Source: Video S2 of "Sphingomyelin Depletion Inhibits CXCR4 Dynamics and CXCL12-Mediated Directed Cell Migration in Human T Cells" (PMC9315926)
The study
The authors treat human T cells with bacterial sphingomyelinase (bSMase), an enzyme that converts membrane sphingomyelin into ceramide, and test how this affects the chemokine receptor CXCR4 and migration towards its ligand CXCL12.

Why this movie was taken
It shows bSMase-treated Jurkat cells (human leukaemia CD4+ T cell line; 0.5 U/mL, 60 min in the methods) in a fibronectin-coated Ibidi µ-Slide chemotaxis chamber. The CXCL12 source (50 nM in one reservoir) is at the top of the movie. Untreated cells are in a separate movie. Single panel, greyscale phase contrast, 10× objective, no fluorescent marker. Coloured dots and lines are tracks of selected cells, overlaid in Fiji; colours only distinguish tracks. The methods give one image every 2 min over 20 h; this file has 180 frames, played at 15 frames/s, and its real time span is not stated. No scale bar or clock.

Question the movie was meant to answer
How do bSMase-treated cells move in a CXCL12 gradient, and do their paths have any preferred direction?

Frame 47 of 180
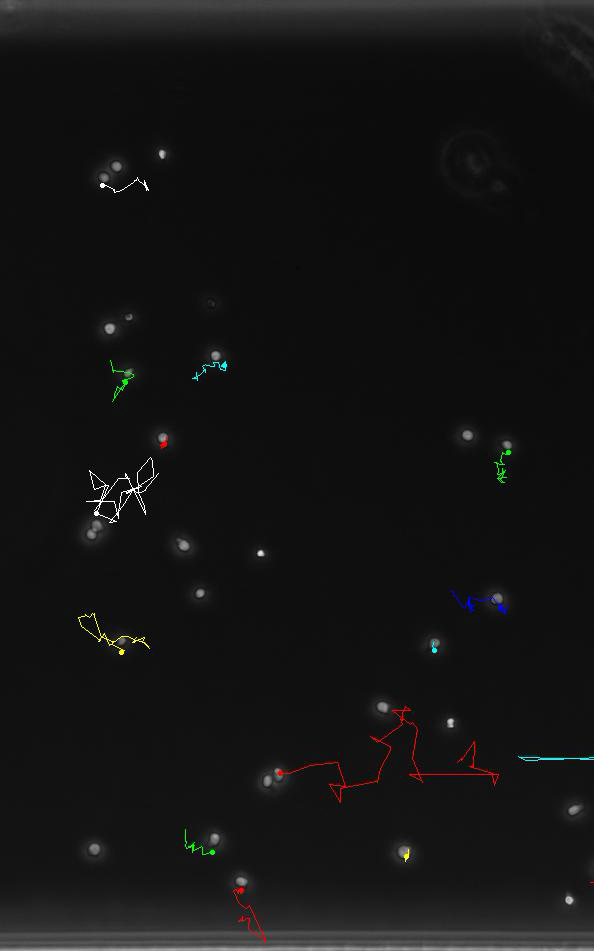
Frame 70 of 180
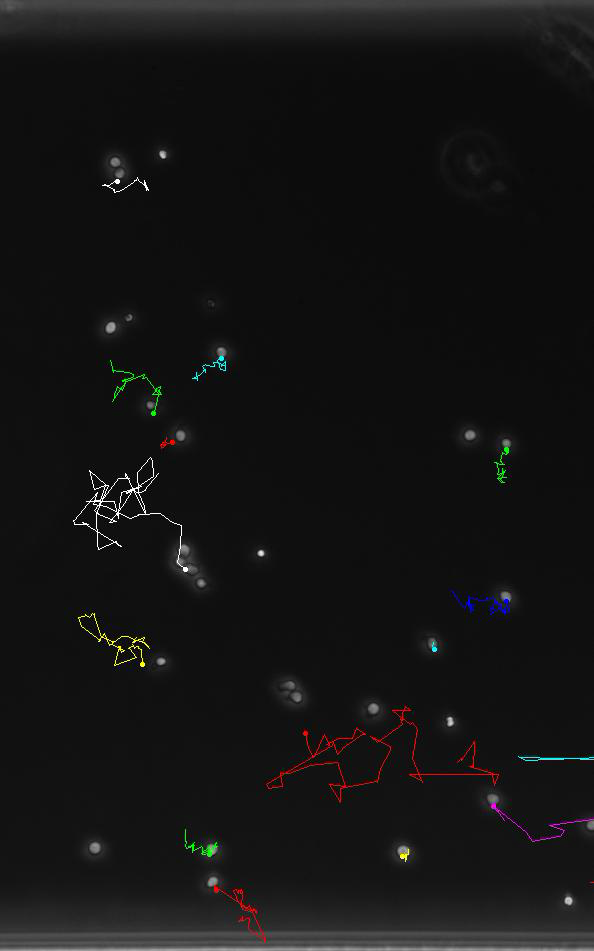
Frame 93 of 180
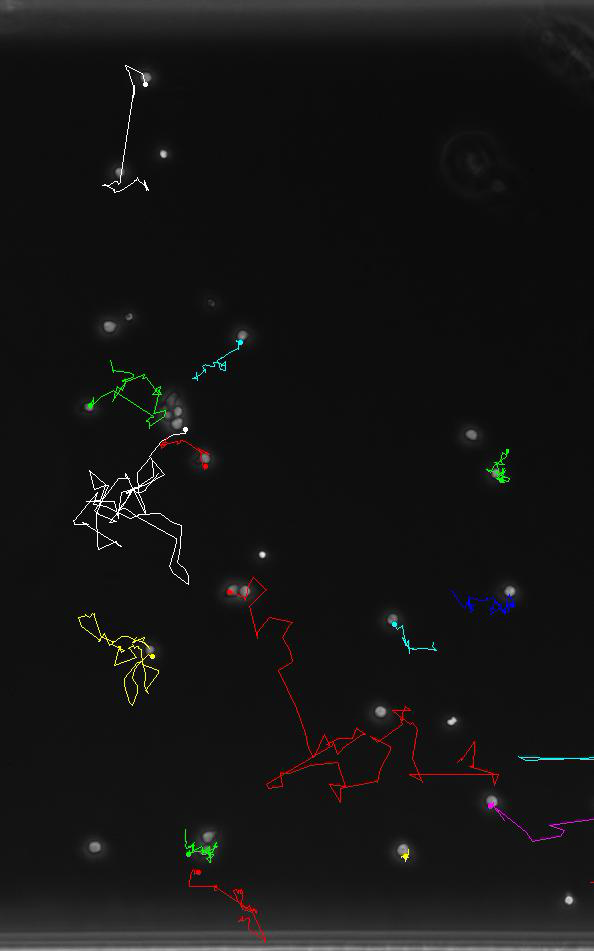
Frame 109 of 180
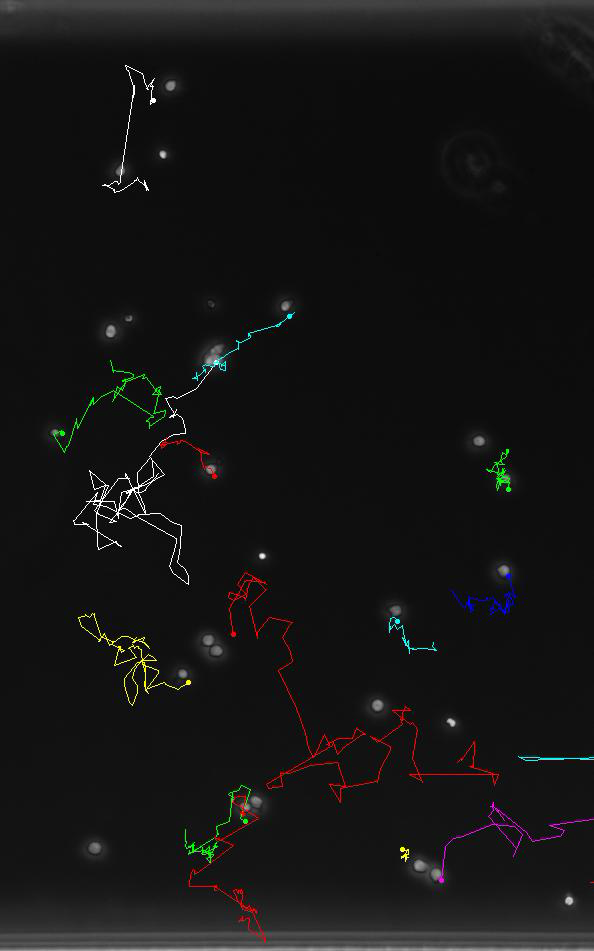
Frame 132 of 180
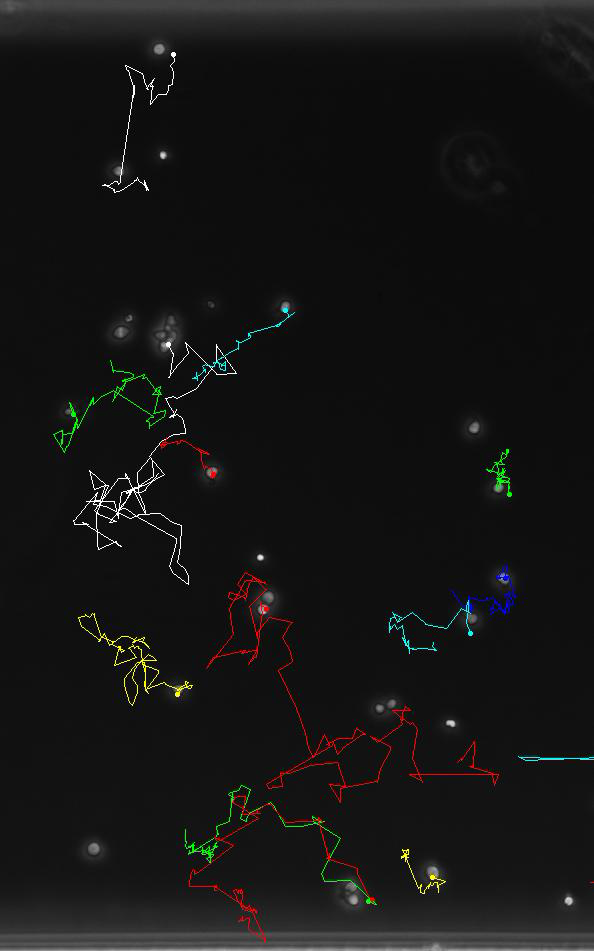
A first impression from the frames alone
Long-stationary cells start to travel when a migrating cell touches them. Seen: in three separate places a cell that had barely moved for dozens of frames starts moving around the time a motile cell arrives. Two neighbours in the left half join the sideways-travelling pair at about frames 67-77 and leave with it. The stalled cell near the lower reservoir and its neighbour depart together after about frame 98 and share a path to the end. The lower-right cell shifts at about frames 108-113, then stays behind. Inference: motility may be conferred by contact, through mechanical towing or a contact signal that restarts actin protrusion, rather than by CXCL12. This might be specific to a ceramide-rich, sticky surface. The background predicts neither. It is not universal, because the central stationary cell is visited twice and stays put.

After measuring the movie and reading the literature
One moving cell clump shifts some bystanders
In one film of enzyme-treated leukaemia T cells, a few resting cells move off when a crawling cell or clump touches them, but most touched cells stay and others start untouched; one small inert-looking body is shoved along by the clump, so mechanical displacement can occur, while a contact signal that switches movement on was not tested.

The tests that the claim needs came out against it or could not be run. If contact restarts resting cells, they should move more after contact than at random times. They did not: 9.4 px in ten frames against 10.4 px (n=6), and 1 of 12 touched spots vacated against about 17% of untouched windows. In untreated Jurkat cells contact went with less movement, not more. The samples are small and the detectors missed one visible case, so an effect in some contacts is not excluded. Traction, actin and adhesion cannot be read from this film.

What is seen? Of the three named episodes, two fit well. In the left half, a cell that had stayed within 4 px for 37 frames was met by a travelling pair at 67, a second cell (which had already wandered) at 70, and all left as one clump. At the lower right, a cell moved about 34 px in frames 107-111 behind the incoming cell that touched it, then slowed when they parted. Near the lower reservoir, two slow wanderers met, rested and left together; no fast visitor arrived. Against the rule, a central cell contacted twice stayed, and three cells started with no visitor.

One object speaks to mechanism. A small ring-like body held its place for 143 frames, then moved about 63 px in frames 144-150 at the front edge of the passing clump, and stayed near its new place to the end. Its look suggests debris or a dead cell, which is inference. So a clump can push or carry a body that otherwise does not travel. In the same passage two resting cells were left behind: 1 of 3 objects moved. A fixed bright debris body visited by another pair did not move, which also argues against flow.

Groups of three or more looked fast in the treated movie, but 7 of 8 group chains follow one clump, and many pairs barely move. Neither a ceramide effect nor contact-conferred motility as a general rule is established.

The paper plots only single-cell tracks, forward index and straightness. Dragging of cells by adherent motile ones is described in another system as migration-by-tethering. My reading, at about 55%, is spontaneous starts plus occasional mechanical displacement: an ordinary result, in one movie, with the interpretation supported only for its mechanical half and only in 1 body and 1 cell.

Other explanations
1. Coincidence alone, about 30%. For: 12-15% of uncontacted samples exceed 25 px in 10 frames; contact-free starts seen; tests null. Against: the two left-half neighbours leave within frames of each other, and the ring body, fixed for 143 frames, shifts exactly as the clump passes.
2. Contact signal that restarts protrusion, about 12%; untested, not excluded. For: recruited cells continue in a lively clump; treated groups of 3+ move 34.5 px per 5 frames versus 3.6 for singles. Against: 7 of those 8 group chains follow one clump's path, the eighth (f22-30) moves 12 px; several touched cells did not start.
3. Flow or stage drift, <2%: debris and distant cells fixed.
4. Tracking overlay: dots are offset from cells and the top white track jumps at 78-79, so shared coloured paths are not proof; raw cells do move together at 93-108.
5. Division or daughter pairs scored as contact (e.g. y849 x96 at 151): affects some automatic events, not the three named ones.

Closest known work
Nearest opened: PMC7477119 (by keyword): breast cancer cells stick to more mobile osteogenic cells and are 'dragged' to move, 'migration-by-tethering'. Same: less mobile cell moved by an adherent motile one. Differs: heterotypic, carcinoma, specific junctions. Left as new: only the same kind of displacement among like T cells, 1 inert-looking body plus 1 cell, in one movie.
PMC3422298 (opened by keyword): MDCK collisions and adhesion lifetimes; same stick-and-detach dynamics, no motility onset.
PMC8430269 (opened by keyword): CXCL12-stimulated H9 T cells alter neighbours' chemotaxis through soluble factors, not contact.
PMC2913244 (not opened, search text only): contact-dependent polarity in neural crest collective chemotaxis.
PMC5566967 (not opened, search text only): neutral sphingomyelinase in T cell directional migration.

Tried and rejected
A check printed nothing (script apparently timed out), rewritten as a check. Window comparison first looked striking (treated 32% of contact windows above 20 px versus 6% alone; untreated 14% versus 20%) but counts every member of the same clump. Grouping into chains and listing them showed the 3+ effect is chiefly one clump; treated pairs are mixed, some 32-51 px per 5 frames, others 1-4 px. Event tests null. Flow and drift rejected. 'Every touched object is dragged' rejected. My first draft called the ring body towed for frames 145-158; a check shows it moved in 144-150, at the clump's front edge, so this was corrected.

